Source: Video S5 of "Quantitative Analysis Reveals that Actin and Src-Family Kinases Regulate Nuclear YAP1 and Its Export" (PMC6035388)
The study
The authors use photobleaching and mathematical modelling to measure how the transcriptional regulator YAP1 moves and binds in immortalised mouse mammary fibroblasts, either normal (NF1) or carcinoma-associated (CAF1). TEAD proteins are DNA-binding transcription factors that partner with YAP1.

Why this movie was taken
It is a FRAP (fluorescence recovery after photobleaching) experiment on TEAD1 itself, for comparison with YAP1. Living cells express TEAD1-mCherry, which reports TEAD1; a circular region in the nucleus is bleached at maximum laser power, then imaged. Layout by label: top row NF1, bottom row CAF1. Left column greyscale; right column apparently the same cell in pseudo-colour for intensity (colour scale not stated). The white or red circle probably marks the bleached region (not stated). Methods give three pre-bleach images and a 2.9 s bleach for FRAP. Confocal, 63x objective. Printed clock 0.00 to 99.09 s; frame interval for TEAD1 not stated. Scale bar 4 µm.

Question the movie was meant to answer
How does TEAD1-mCherry signal in the bleached region behave over time, and is it similar or different in NF1 and CAF1?

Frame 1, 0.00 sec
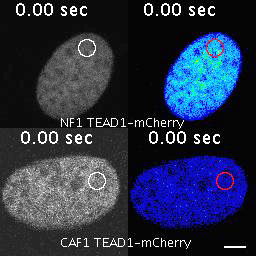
In both fibroblasts TEAD1 is concentrated in the nucleus and at steady state: TEAD1-mCherry fills each oval nucleus, while the surrounding cytoplasm is near background. TEAD1 carries its own DNA-binding domain, and YAP1, which has none, relies on partners such as TEAD to reach its target genes. From other work, transcription factors like this alternate between diffusing through the nucleoplasm and binding chromatin for anything from under a second to minutes.

The signal is mildly mottled, with small darker patches that are probably nucleoli or chromatin regions poor in TEAD1. A uniform-looking average like this cannot tell free molecules from bound ones, because exchange between them is invisible at equilibrium.

Bleaching will break that symmetry. Destroying mCherry in the circled region, about 3 µm across, leaves TEAD1 itself in place but dark, so any recovery must come from fluorescent molecules moving in as dark ones leave. Free TEAD1 should refill the spot within seconds, whereas long-bound TEAD1 would keep it dark.

Neither circle is darker than its surroundings yet, so both nuclei appear unbleached. The NF1 and CAF1 nuclei rank oppositely in brightness in the two display versions, so their TEAD1 levels cannot be compared here; each must be judged against its own starting state.

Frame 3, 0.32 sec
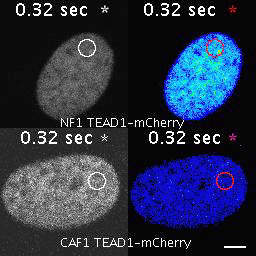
TEAD1 is still at steady state in both nuclei. TEAD1-mCherry inside each circle matches the surrounding nucleoplasm across the three time points from 0.00 to 0.32 s, so no bleach is visible yet. These are probably the three pre-bleach images, and the asterisk that has just appeared probably marks the bleach pulse. The lack of obvious dimming also suggests that imaging alone destroys little mCherry on this short timescale, so a later dark spot could be credited to the bleach.

The larger TEAD1-poor patches, such as the one beside the circle in the CAF1 nucleus, stay in place while the fine bright specks change from image to image. The patches are therefore probably real nuclear structure, consistent with nucleoli, whereas the specks are mostly detector noise and not TEAD1 clusters moving. TEAD1 molecules are presumably exchanging between chromatin and nucleoplasm throughout, but with every region equally fluorescent on average, that traffic remains hidden in both cell types.

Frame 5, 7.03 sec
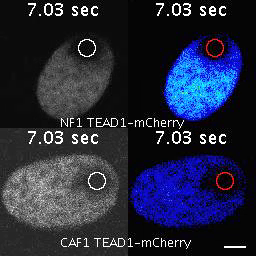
The bleach has erased about 95% of TEAD1-mCherry signal from the circled chromatin in both nuclei, and roughly a quarter of the signal in the whole imaged plane of each nucleus. The loss grades back up over several µm: half is gone 3 µm from the circle's centre, well outside its 1.5 µm radius, and the far end stays bright.

The inner part of this halo does not need moving TEAD1. In this study's control, chromatin-bound H2B-GFP bleached in a circle of similar size also loses half its signal at about 2.5 µm, so the beam itself reaches that far. NF1's nuclear tip lies under 3 µm from the circle's centre, where this can explain much of its dimming. TEAD1's halo extends further, to about 6 µm, and that outer part suggests molecules darkened in the beam and then spreading, although dye and exposure differ from the control.

Nothing was imaged for about 6.5 s, against 2.9 s in the authors' YAP1 and control recordings, so early exchange went unseen. Darkness here therefore does not by itself mean long-bound TEAD1, because the nearby mobile pool is depleted too.

From 6.87 to 7.03 s there is no clear refilling beyond image noise. NF1 and CAF1 start from holes of similar depth and width.

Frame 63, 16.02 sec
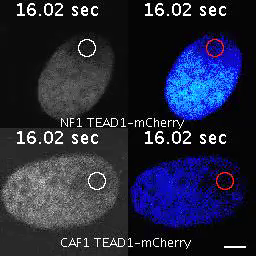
TEAD1 is exchanging in both nuclei, but slowly: over these 9 s TEAD1-mCherry in the circle has risen from about 5% of its starting level to about 20% in NF1 and 30% in CAF1. The whole bleached end remains dim. The refilling is gradual, with no sudden step.

Two of this study's control proteins bracket this behaviour. An H2B-GFP hole does not refill over 15 s, while free EGFP evens out across the nucleus within a few seconds. TEAD1 lies between them, which suggests that repeated chromatin binding slows its spread without holding it permanently. The wide halo also lengthens recovery, because fluorescent molecules must come from farther away.

The unbleached ends of both nuclei have dimmed by about 5 to 7%, from mixing with dark TEAD1 and from bleaching by repeated imaging, so the fading contrast partly overstates recovery.

CAF1's circle is ahead in this interval. That need not mean faster TEAD1: NF1's circle sits closer to the nuclear tip, where there is little fluorescent TEAD1 to draw on, and the same mobility in these two nuclei would give a similar lead.

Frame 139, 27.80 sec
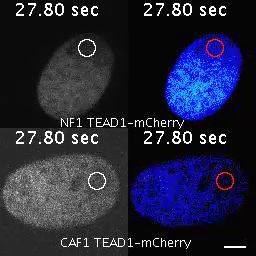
TEAD1 keeps returning to the bleached chromatin in both nuclei, but over these 12 s the gain is smaller than in the previous 9 s. In NF1 the TEAD1-mCherry signal inside the circle and at the nuclear tip has become more even, though that end is still dimmer than the rest. In CAF1 the circle now nearly matches its immediate surroundings in the greyscale.

The returning TEAD1 is selective about where it goes. The TEAD1-poor patch beside the CAF1 circle, which had merged with the bleach halo, stands out again as darker than the circle, and a similar patch is emerging beside the NF1 circle. This fits refilled chromatin around nucleoli that continue to exclude TEAD1.

The far end of NF1 dims a little further, so the levelling combines real influx with dilution by dark TEAD1 or imaging bleach. Slowing is expected as the gradient shrinks, and does not by itself show a long-bound fraction. I see no clear difference between NF1 and CAF1.

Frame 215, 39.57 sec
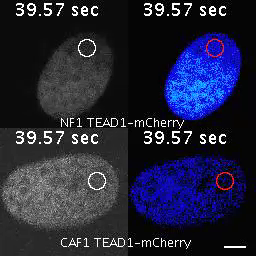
TEAD1 is still mixing between the bleached and unbleached ends of both nuclei, and slowly. Over these 12 s TEAD1-mCherry in the circle rises from 31 to 37% of its starting level in NF1 and from 37 to 40% in CAF1. The unbleached end fades in both, to about 80% of its start, so the gradient along each nucleus flattens from both sides but remains steep more than 30 s after the bleach.

What remains is mainly an end-to-end gradient with no sharp circular hole. Simple diffusion starting from the pattern left by the bleach matches this pace at an effective value of roughly 0.3 to 0.5 µm²/s in both nuclei. Inert fluorescent proteins of similar size move through nuclei at about 20 µm²/s (PMC2660426), so TEAD1 is probably held back by repeated chromatin binding. In other cells TEAD1 moves at about 1 µm²/s by a shorter-range method, with most binding events lasting around a second and a minority tens of seconds (PMC12293108). The slower spread here may reflect such longer stays.

The TEAD1-poor patch beside the CAF1 circle keeps its contrast with its surroundings, as expected of a stable structure. NF1 and CAF1 show no clear difference in kind.

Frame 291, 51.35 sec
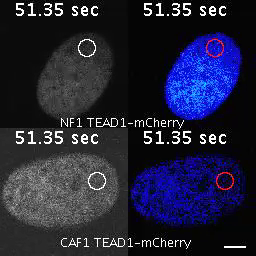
TEAD1 is still far from evenly mixed in either nucleus. TEAD1-mCherry in the circle edges up to about 40% of its starting level in NF1 and 43% in CAF1, while the unbleached ends have fallen to about 73 and 74%. Relative to its own start, the bleached chromatin therefore holds only a little over half as much fluorescent TEAD1 as the far end. In CAF1 the circle is within about a tenth of its immediate surroundings, so what persists is a broad gradient.

Both nuclei lose about 5% of their total signal over these 12 s. Repeated imaging therefore now offsets much of what exchange delivers, and the small rise in the circle understates the TEAD1 flowing in.

Neither nucleus brightens overall, so import of fluorescent TEAD1 from the nearly empty cytoplasm is probably negligible on this timescale. The nucleus then acts as a closed pool, and a circle that stays below its starting level need not hold immobile TEAD1, because the bleach darkened about a quarter of the signal in this plane.

The TEAD1-poor patch beside the CAF1 circle stays distinct. NF1 and CAF1 behave alike in kind.

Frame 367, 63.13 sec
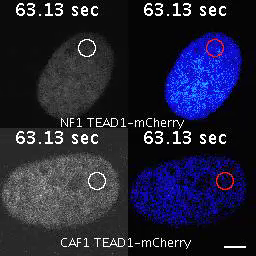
TEAD1 is still levelling slowly along both nuclei. TEAD1-mCherry in the circle barely rises, to 41% of its starting level in NF1 and 44% in CAF1, while the unbleached ends fade to 66 and 70%. The bleached end thus remains nearly 40% dimmer than the far end in both cells, relative to their starting levels. CAF1 changes as NF1 does, although its noisier signal makes this harder to see from image to image.

A residual gradient needs no immobile TEAD1. With effective diffusion near 0.4 µm²/s, a 17 µm nucleus should relax with a time constant of about 70 s. After correction for each nucleus's overall fading, somewhat more than a third of the initial difference between the circle and the far end is left, broadly what such slow mixing predicts and more than expected at 1 µm²/s. CAF1's nucleus is almost 22 µm long, so it should level about 1.7 times more slowly even with identical TEAD1 binding.

The dark patches beside both circles persist as the halo fades, supporting TEAD1-poor structures, probably nucleoli. NF1 and CAF1 still look alike in kind.

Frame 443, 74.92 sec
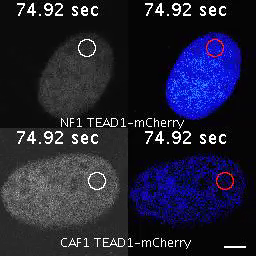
TEAD1 is still redistributing in both nuclei, although the circles no longer brighten. TEAD1-mCherry in the circle holds near 41% of its starting level in NF1 and 43% in CAF1, while the far ends drop to 60 and 65%, so the difference now shrinks from the bright side. Both bleached ends remain about a third dimmer than the far ends.

Most of that fading is probably bleaching by imaging, since each nucleus loses about 5 to 6% of its total signal in these 12 s and has now been scanned hundreds of times. Yet the circles do not share the loss. Fluorescent TEAD1 must therefore still be flowing in about as fast as imaging destroys it.

No sharp disc marks the circle, unlike the H2B-GFP hole in this study's control, which stays dark. TEAD1 bound there for over a minute is therefore probably a small fraction. NF1's circle is still roughly 15% below the chromatin just outside it, and CAF1's about 10%. That leaves room for some TEAD1 with long stays on chromatin, although much of the shortfall is the slope of the broad gradient. NF1 and CAF1 agree on this.

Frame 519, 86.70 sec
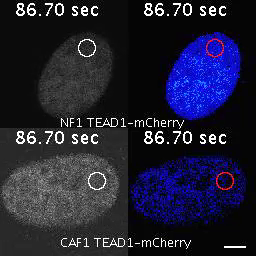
TEAD1 keeps spreading between the two ends of each nucleus, hidden behind a circle that looks unchanged. TEAD1-mCherry in the circle holds at 41 to 43% of its starting level in both cells, while each nucleus as a whole loses about 4% over these 12 s and the far ends fade to 56% in NF1 and 61% in CAF1. A region that keeps its signal while its surroundings are being bleached by imaging is still gaining fluorescent TEAD1 from them. Relative to the nuclear average, both circles climb by a few per cent.

The bleached ends remain roughly 25 to 30% dimmer than the far ends, so the traffic of TEAD1 on and off chromatin is not yet fully hidden, as it was before the bleach.

Bleaching that removes the same fraction everywhere shrinks the absolute difference between the two ends without any TEAD1 moving. The proportional difference is the better guide, and it is closing slowly in both cells. The TEAD1-poor patch beside the CAF1 circle stays in place, and NF1 and CAF1 remain alike in kind.

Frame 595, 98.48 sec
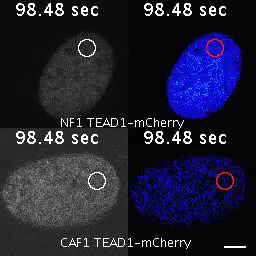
TEAD1 is still slowly levelling in both nuclei. TEAD1-mCherry in the circle holds at about 41% of its starting level in NF1 and 44% in CAF1, while the far ends fade to about 52 and 58%, so the bleached ends are now a little over 20% dimmer than the far ends. CAF1 fades along with NF1. The TEAD1-poor patches beside both circles remain, probably nucleoli.

After correction for overall fading, about a fifth of the initial difference between circle and far end is left in both cells. At 1 µm²/s almost none should remain, so TEAD1's effective spread is slower, roughly 0.3 to 0.5 µm²/s. NF1's circle is still about a tenth below the chromatin just outside it, which allows for a small fraction bound for tens of seconds.

Over the whole movie, TEAD1 refilled the bleached chromatin in both cells over tens of seconds, fastest early on, and the circle stayed below its starting signal. The bleach darkened about a quarter of the signal in each imaged nucleus and imaging removed a further third of what was left, which explains much of that shortfall. Repeated chromatin binding remains the likeliest cause of the slow exchange. NF1 and CAF1 look similar, but with one cell each a modest difference in rate could be missed.

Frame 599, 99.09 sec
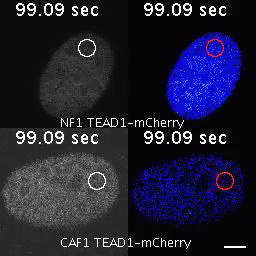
TEAD1 shows no net change in either nucleus over this last 0.6 s. TEAD1-mCherry inside each circle varies only as much as neighbouring images flicker, including the few brighter specks in the NF1 circle, while the TEAD1-poor patch beside the CAF1 circle stays in place.

That stillness does not mean TEAD1 has stopped. At an effective diffusion of roughly 0.3 to 0.5 µm²/s, a molecule would typically wander about 1 µm in this time, two thirds of the circle's radius. Much of the TEAD1 near the circle's edge has therefore probably been exchanged, unseen because neighbouring regions now carry nearly the same share of fluorescent molecules.

The movie ends with both circles refilled to within about a tenth of nearby chromatin but below their starting signal, and with the far ends still somewhat brighter. This is consistent with largely mobile TEAD1 slowed by repeated binding. NF1 and CAF1 behave alike in kind; any difference in rate would need corrected recovery curves from many cells.

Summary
TEAD1 is a DNA-binding transcription factor that holds YAP1, which cannot bind DNA itself, at target genes. In other cells most TEAD1 binding events last about a second and a minority tens of seconds (PMC12293108). At 0.00–0.32 s TEAD1-mCherry filled both nuclei at steady state, which hid that traffic. By 7.03 s the bleach had removed about 95% of the signal in the circle, left a halo several µm wide, and taken about a quarter of the signal in each imaged nucleus. By 16.02 s fluorescent TEAD1 had refilled the circles to about 20% (NF1) and 30% (CAF1) of their start. The gain then slowed, reaching about 40–44% by 50–60 s and holding there. Both unbleached ends faded throughout, to 52% in NF1 and 58% in CAF1, so a gradient persisted to the end, still a little over 20% near 98 s. Each nucleus lost about a third of its remaining signal after the bleach, probably mostly to imaging. Steady circles in fading nuclei imply that TEAD1 kept flowing in. TEAD1 is therefore probably mostly mobile, but strongly slowed by repeated chromatin binding.

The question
The movie answers this partly. It shows clearly that TEAD1-mCherry in the bleached region drops, then recovers gradually and incompletely over tens of seconds, fastest early on: compare 0.00, 7.03, 16.02, 27.80 and 51.35 s. From about 60 s the circle's own signal is flat, although it still gains relative to the fading nucleus. NF1 and CAF1 follow the same course. CAF1's circle leads at 16.02 s, but the different bleach geometry and nuclear shape can account for this: an effective diffusion of roughly 0.3–0.5 µm²/s suits both cells. The movie cannot show that their rates or bound fractions are equal. There is one cell of each, early exchange went unimaged, and single-rate diffusion is only approximate. That needs recovery curves corrected for imaging loss, from many cells.

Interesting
1. The bleach darkened TEAD1 far beyond the circle (7.03 s). In this study's H2B-GFP control the beam alone darkens chromatin out to about 3 µm, which covers NF1's nuclear tip. TEAD1's halo reaches about 6 µm, so some TEAD1 probably moved during the unimaged 6.5 s and a fast fraction could be missed. Moderately sure, since dye and exposure differ. Test: the same bleach on H2B-mCherry, or a shorter pulse.

2. TEAD1's effective diffusion of roughly 0.3–0.5 µm²/s is far below the 20 µm²/s or so of inert proteins of similar size (PMC2660426), and below the 1 µm²/s measured for TEAD1 in other cells (PMC12293108). Here free EGFP levels within seconds and an H2B-GFP hole does not refill over 15 s, so TEAD1 lies between. Fairly sure that binding is the brake, because TEAD1 lacking its DNA-binding domain moves much faster in HeLa cells (PMC12293108); less sure of the dwell times. Test: that mutant and single-molecule tracking in these fibroblasts.

3. TEAD1-poor patches beside both circles kept their contrast with nearby chromatin and remained visible after recovery (CAF1 at 0.00, 51.35 and 99.09 s). They may be nucleoli or chromatin that excludes TEAD1. Sure that they are stable, less sure what they are. Test: co-image fibrillarin and a DNA stain.

